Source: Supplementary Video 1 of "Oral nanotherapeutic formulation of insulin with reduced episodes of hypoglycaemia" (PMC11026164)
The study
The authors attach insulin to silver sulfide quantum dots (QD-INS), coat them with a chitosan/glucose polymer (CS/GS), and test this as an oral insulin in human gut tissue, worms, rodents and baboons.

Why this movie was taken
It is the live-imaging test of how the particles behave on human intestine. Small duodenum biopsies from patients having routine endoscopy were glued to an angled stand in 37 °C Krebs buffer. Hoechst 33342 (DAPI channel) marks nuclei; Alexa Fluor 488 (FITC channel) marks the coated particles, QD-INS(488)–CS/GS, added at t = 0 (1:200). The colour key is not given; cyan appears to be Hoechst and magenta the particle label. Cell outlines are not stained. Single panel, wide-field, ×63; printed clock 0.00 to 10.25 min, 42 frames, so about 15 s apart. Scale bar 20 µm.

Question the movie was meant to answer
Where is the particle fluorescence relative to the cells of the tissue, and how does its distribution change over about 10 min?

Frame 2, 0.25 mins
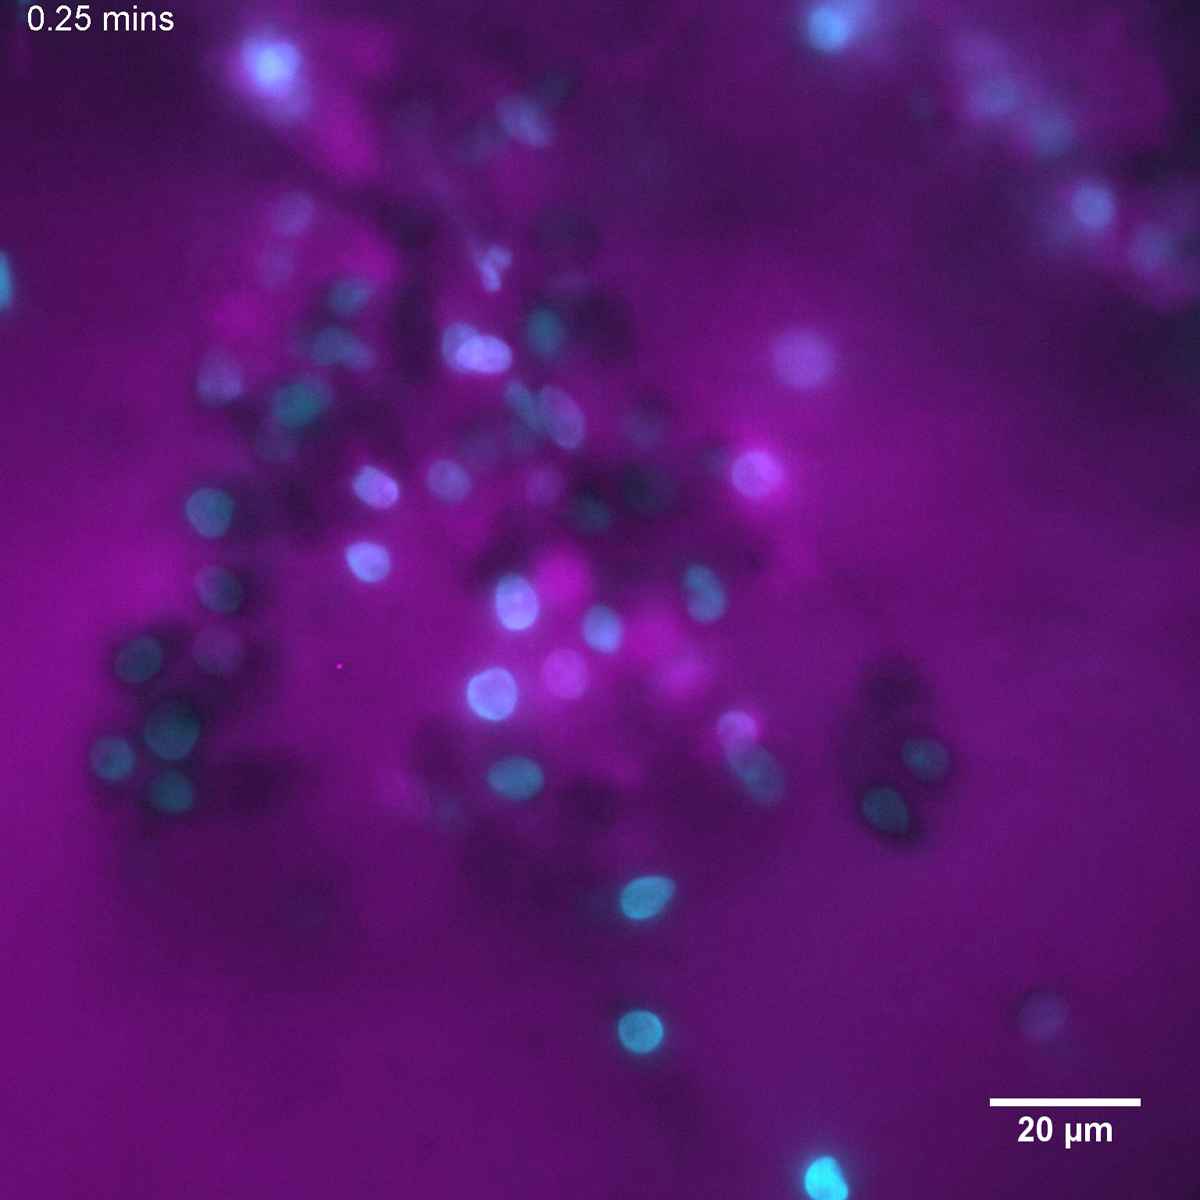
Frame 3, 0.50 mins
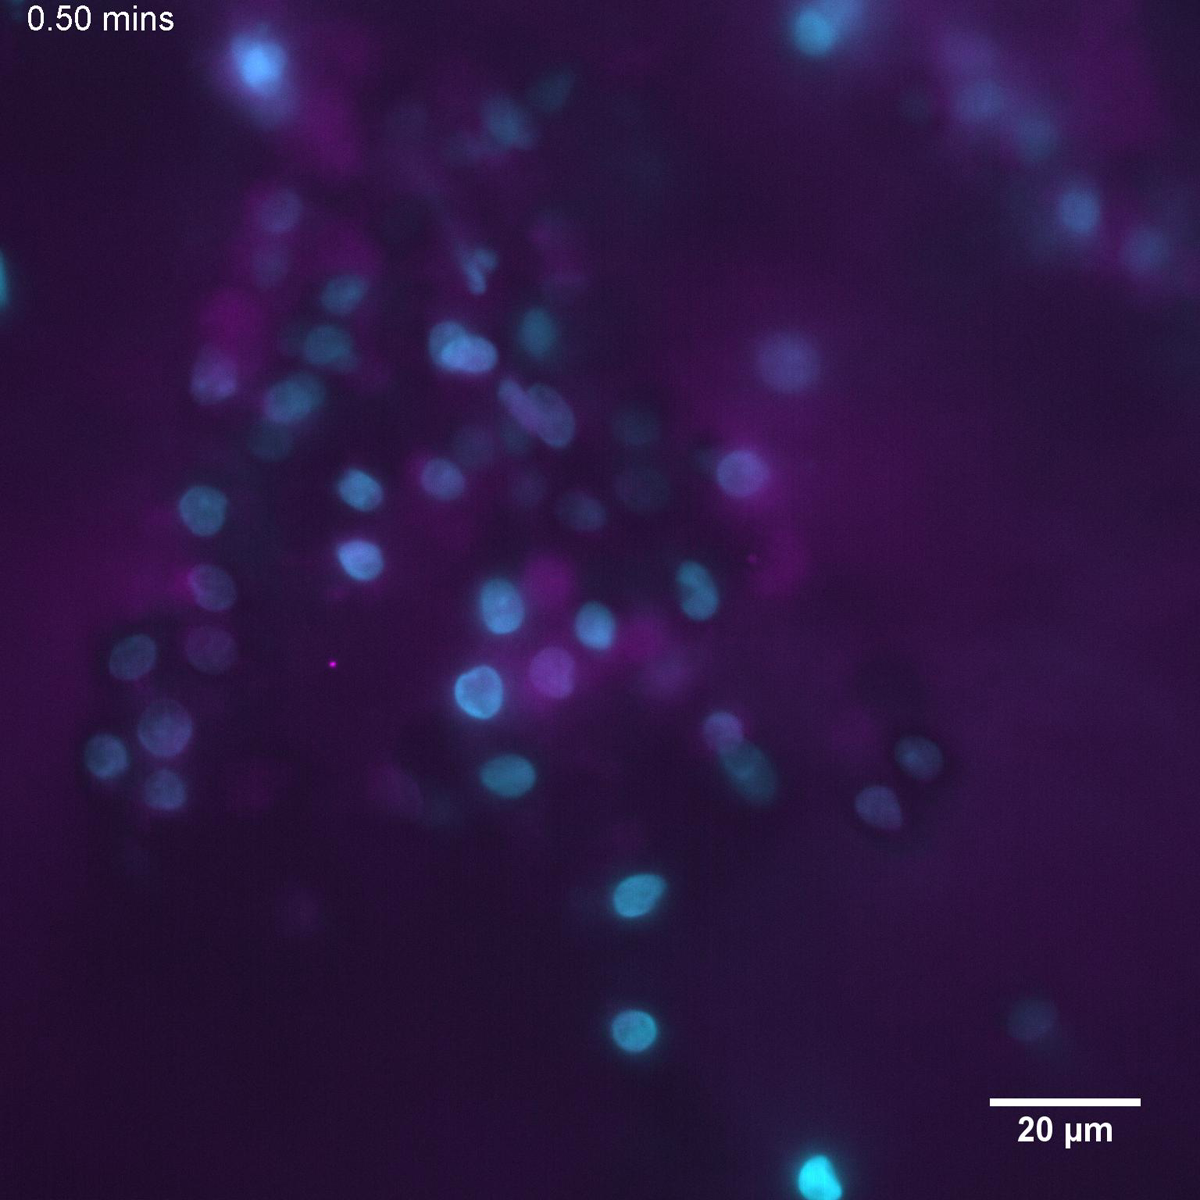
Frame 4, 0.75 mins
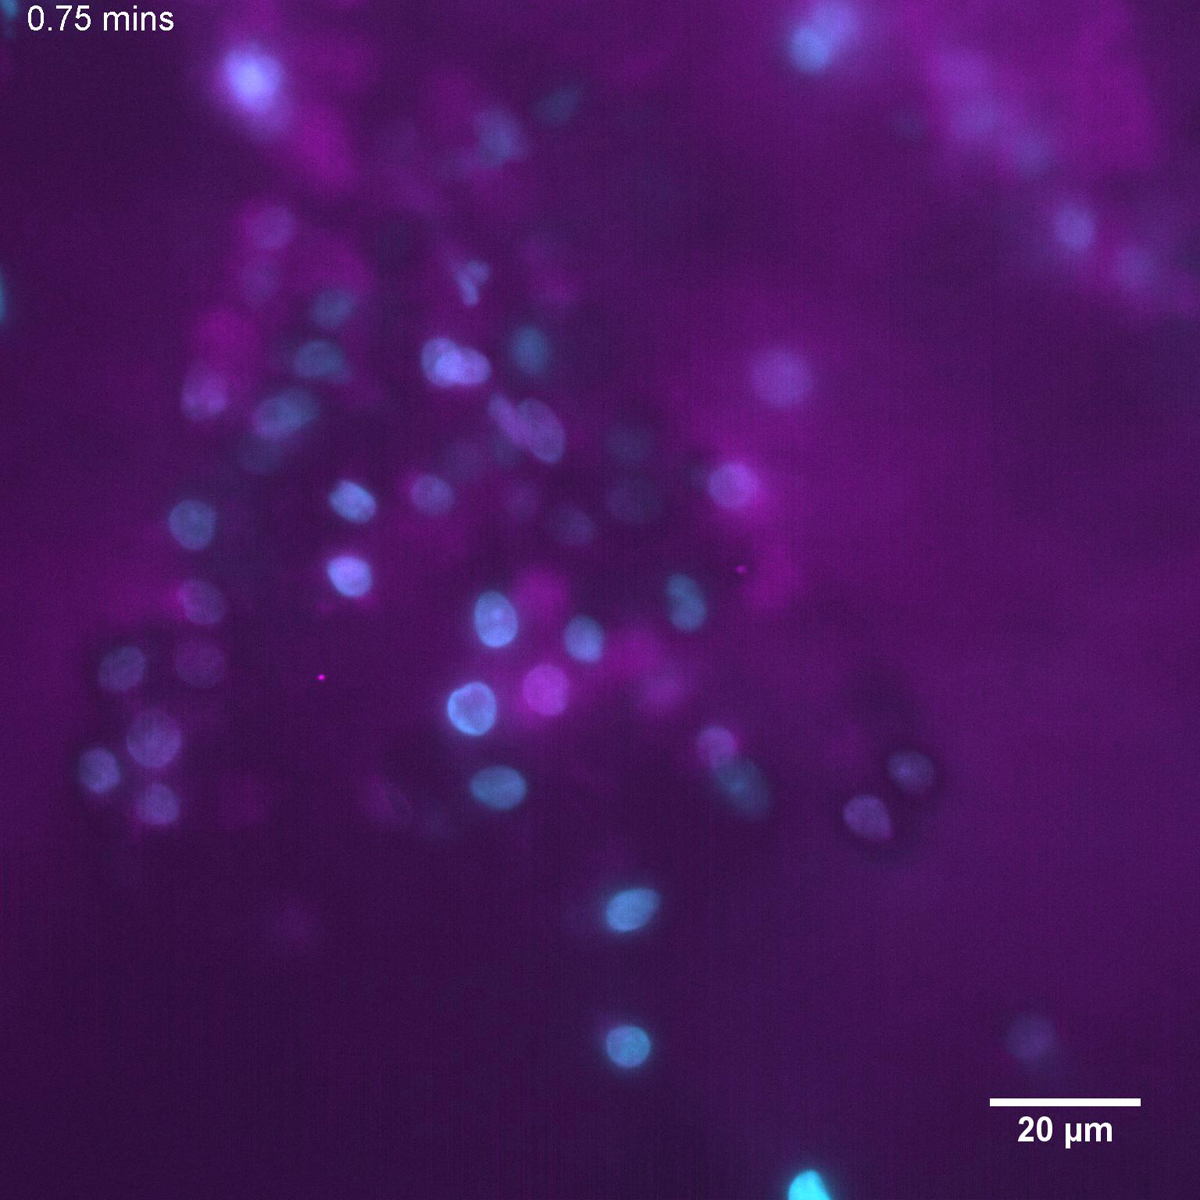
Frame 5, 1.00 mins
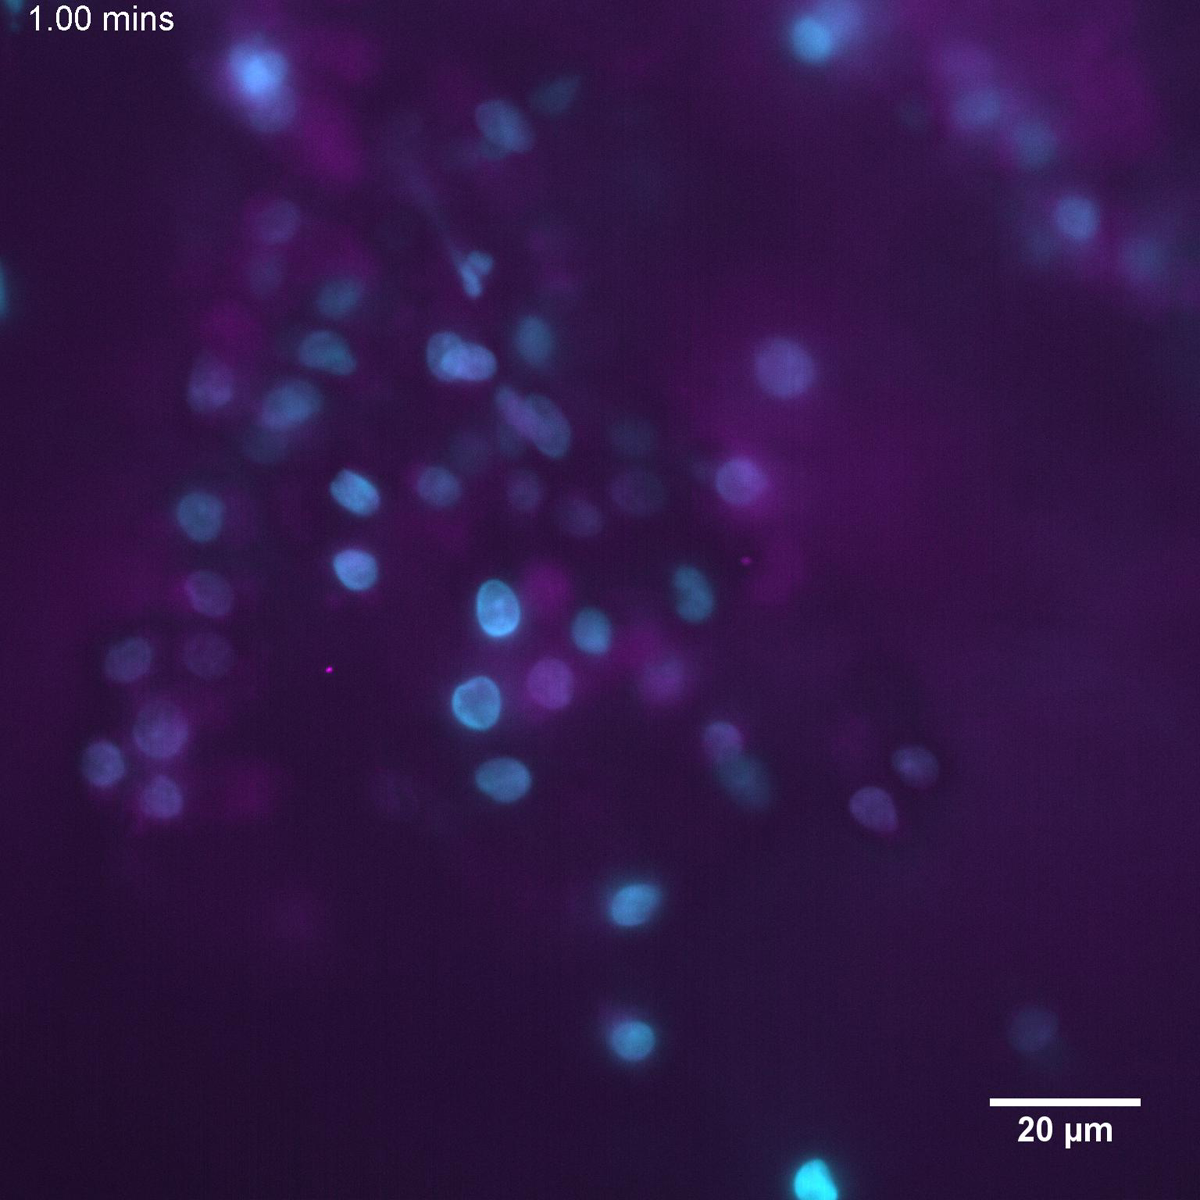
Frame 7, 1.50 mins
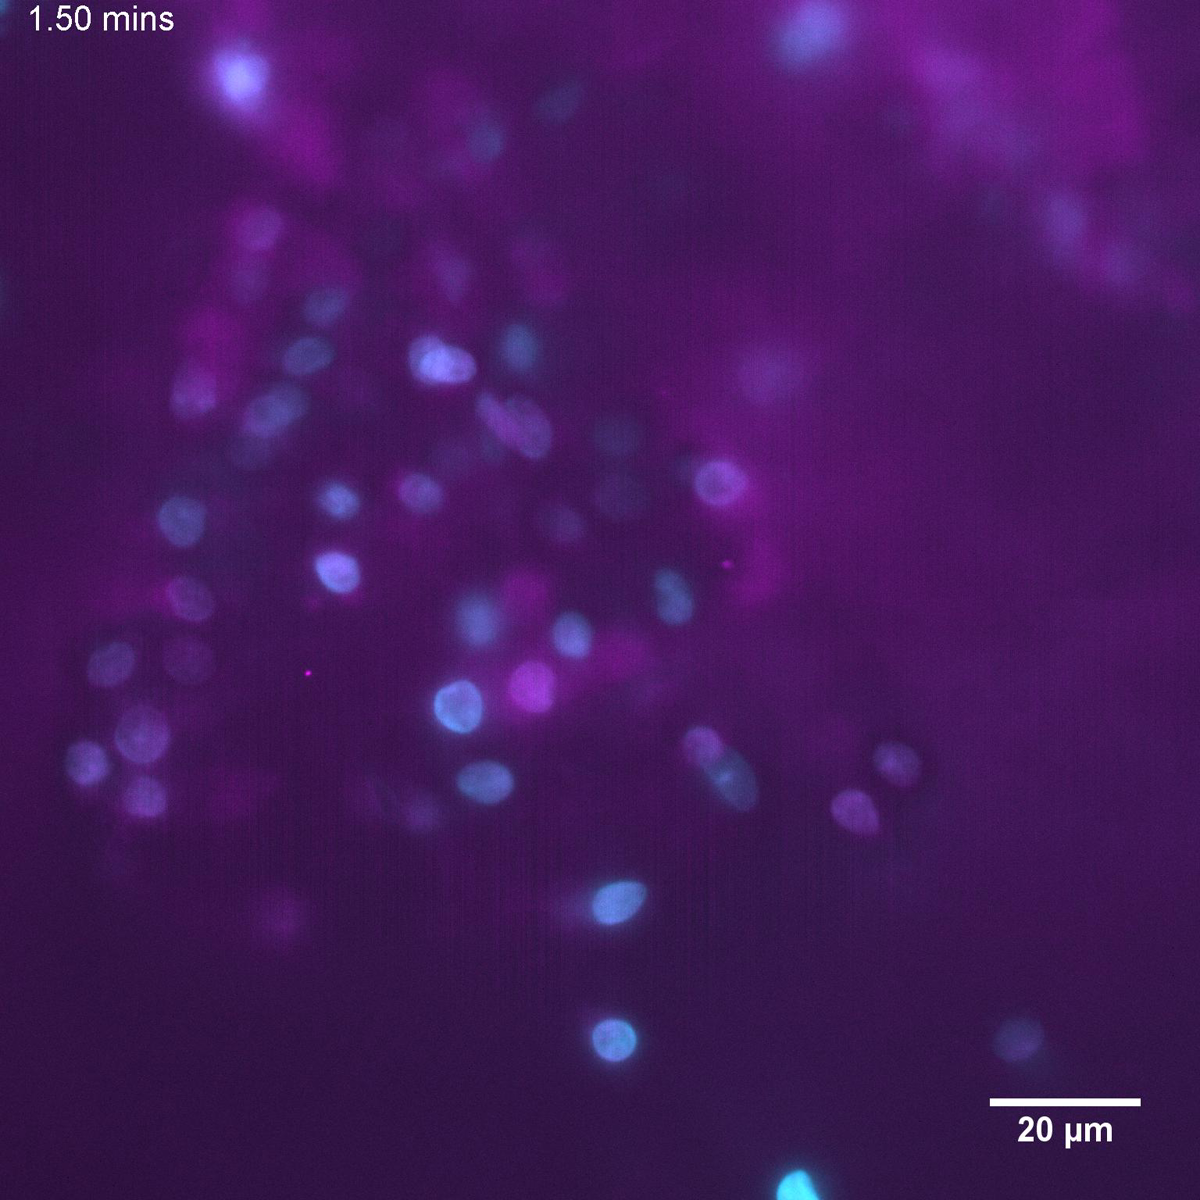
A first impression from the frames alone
Cells pass from label-excluding to label-positive and back to label-excluding, while another group follows a different course. Seen: the flank pair and cluster are darker than the fluid at 0.25. Their nuclei become label-positive from 0.50, peak near 2.25, lose contrast around 4.50-5.50 and are dark again at 7.75-10.25. Many central nuclei dip near 3.25 and are positive from 4.50. A display change that rises or falls uniformly cannot turn a cell from darker to brighter than adjacent fluid and back, although combined light from several depths can. Established: a durably permeabilised or endocytosing cell should not normally return to clean exclusion within minutes. Inference: either a moving focal or illumination depth produces apparent loading, or some cells have a brief membrane leak that reseals and clears dye. Transient permeabilisation by the chitosan coat would be the notable possibility.

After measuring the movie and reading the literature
Some gut cells light up, then exclude label
In one movie of human gut tissue, 17 of 22 tracked cells that first looked darker than the fluorescent nanoparticle fluid glowed for a few minutes, brightest at their nuclei, and then looked dark again; why is not known, because no control was filmed.

No control movie, membrane stain or optical section exists here, so the cause cannot be tested. What follows separates the pattern, which is sound, from its mechanism, which is open.

The question is whether gut cells that first keep the particle label out take it in, and keep it. I tracked 47 nuclei through the movie and split them only by their state at 0.25 min. Of 22 cells darker than the fluid, all 22 were brighter than it at 2.0-2.5 min and 17 were dark again at the end. Of the five failures, four are poorly tracked and one is not. Of 19 cells bright at the start, none ended dark. With the strictest tracking and focus filter the counts are 9 of 9 and 0 of 5. In a cell followed closely the whole body is dark, then bright with the nucleus brightest, then dark. The course is not perfectly smooth: contrast flickers back at 6.25 and 7.00 min. The central dip at 3.25 min is less general than the first reader thought: 11 of 19, and only 4 of 12 well-tracked cells.

Simple artefacts do not cover this. Gain cannot reverse sign, and a fixed speck did not brighten with the fluid. Specks in the particle channel keep their width, and a nucleus back in focus at 5.5 min had no label contrast. Against me, red edges are blunter than Hoechst edges at the peak, so haze contributes, and one speck dims threefold to fourfold in 4 min, so bleaching may help the fall. Light from mixed depths remains the strongest rival.

My reading, slightly under even odds, is that a small diffusible part of the label enters, gathers in nuclei and is lost, while bulk label stays outside. Particles of about 150 nm seem large for this, and shed dye after dialysis is a documented hazard; yet fast nuclear entry of other particles is also reported. Neither a fixed response to the fluid nor a constant leak fits. Brief opening and resealing is known in B cells; that the chitosan coat does this here is untested.

The paper covers part of it. Figure 3 shows unstained cells at 15 s and a pooled rise and partial fall, ending at 4 min. It calls uptake mainly cytoplasmic and mentions exocytosis after 8 min. I found no report of the return to exclusion or of the two starting states. The use of the finding is a caution for one explant: in most initially excluding cells the diffuse signal is not lasting uptake.

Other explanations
1. Mixed depths or focus change (about 28%).
FOR: wide-field, thick tissue; blunter red edges at the peak; lower nuclei 49/50 lose red contrast when they blur at 3.5-3.75 min; nuclei of cells 41 and 33 change in Hoechst by the end (correlation 0.66 and 0.77).
AGAINST: 9/9 strictly focus-stable initially dark nuclei still run the full course. Nucleus 49 is back in focus at 5.5 min yet red contrast is +1. Specks in the particle channel keep a width near 2 px (1.7-2.5) in the sampled frames, so that channel's plane did not shift grossly. Light added from other depths is not excluded.

2. Bleaching of a trapped pool (about 15%, possibly a contributor).
FOR: early speck P1 falls from 88 to 23 by 4.25 min without widening, half-time roughly 1.4 min.
AGAINST: later specks fall little over 4.5-10 min (for example 69 to 51, 68 to 65) and 17/19 initially bright nuclei stay bright. Bleaching cannot explain the rise.

3. Hoechst bleed-through or photoconversion to green (about 7%).
FOR: known hazard (PMC6392149); red/green contrast rank correlation reaches 0.6 at 3.75 and 4.75 min.
AGAINST: correlation -0.05 to 0.14 at 0.25, 0.5 and 3.25 min; bright-Hoechst nucleus 40 stays weak in red; Hoechst persists when red contrast is gone; cytoplasm brightens too.

4. Gain or display change alone (about 3%).
AGAINST: cannot reverse sign; P1 does not brighten when fluid jumps 86 to 118 at 3.25 min.

5. Endocytosis and exocytosis, the authors' reading, as source of this diffuse signal (about 2%): the signal is diffuse and highest at nuclei. The late specks may be vesicles; untested.

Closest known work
Nearest: PMC11026164 (opened), the source. Same movie; pooled rise and partial fall to 4 min. Left as new: the return to exclusion in 17 of 22 initially dark cells, and that none of 19 initially bright cells ends dark.
PMC3188558 (opened): dye eluting from nanoparticles despite dialysis spreads through cells and mimics uptake. Same kind of label hazard; different dye, particle and timescale; no minute-scale loss in the passages read.
PMC8589448 (opened): B cells made permeable by surface antigen later exclude a second dye. Same reversible-leak idea with a proper two-dye test; different trigger, and the first dye stays in.
PMC3637372 (opened): polystyrene and silica particles enter within seconds and reach nuclei within minutes in cultured cells. Same fast nuclear arrival; different particles; no return to exclusion in the passages read.
PMC6392149 (opened): Hoechst photoconversion into the green channel; an artefact rival.
PMC4246133 and PMC11371239 (search abstracts only): Hoechst photoconversion; membrane damage by cell-penetrating peptides, described as irreparable.
None of 10 searches returned this fill-and-clear course in gut cells with a chitosan particle.

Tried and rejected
- Gain or exposure change alone: rejected by sign reversal and by speck P1.
- Fixed function of fluid brightness: R2 0.27.
- Constant-rate leak: R2 0.12, and 0.35 with offset (at parameter bounds), outer cells; 0.05 central cells; synthetic control 0.98.
- Hoechst brightness as marker of the two groups (dead against live): medians 38 and 67, p = 0.44, so cell death is not shown.
- My first Hoechst sharpness score was uninformative (0.01-0.02 in most nuclei).
- A second early speck could not be tracked.
- My earlier split at +/-10 was read off by eye; replaced by the computed +/-3 split of a check. It lowers the full-course share to 17/22 and shows that the central dip is not general.

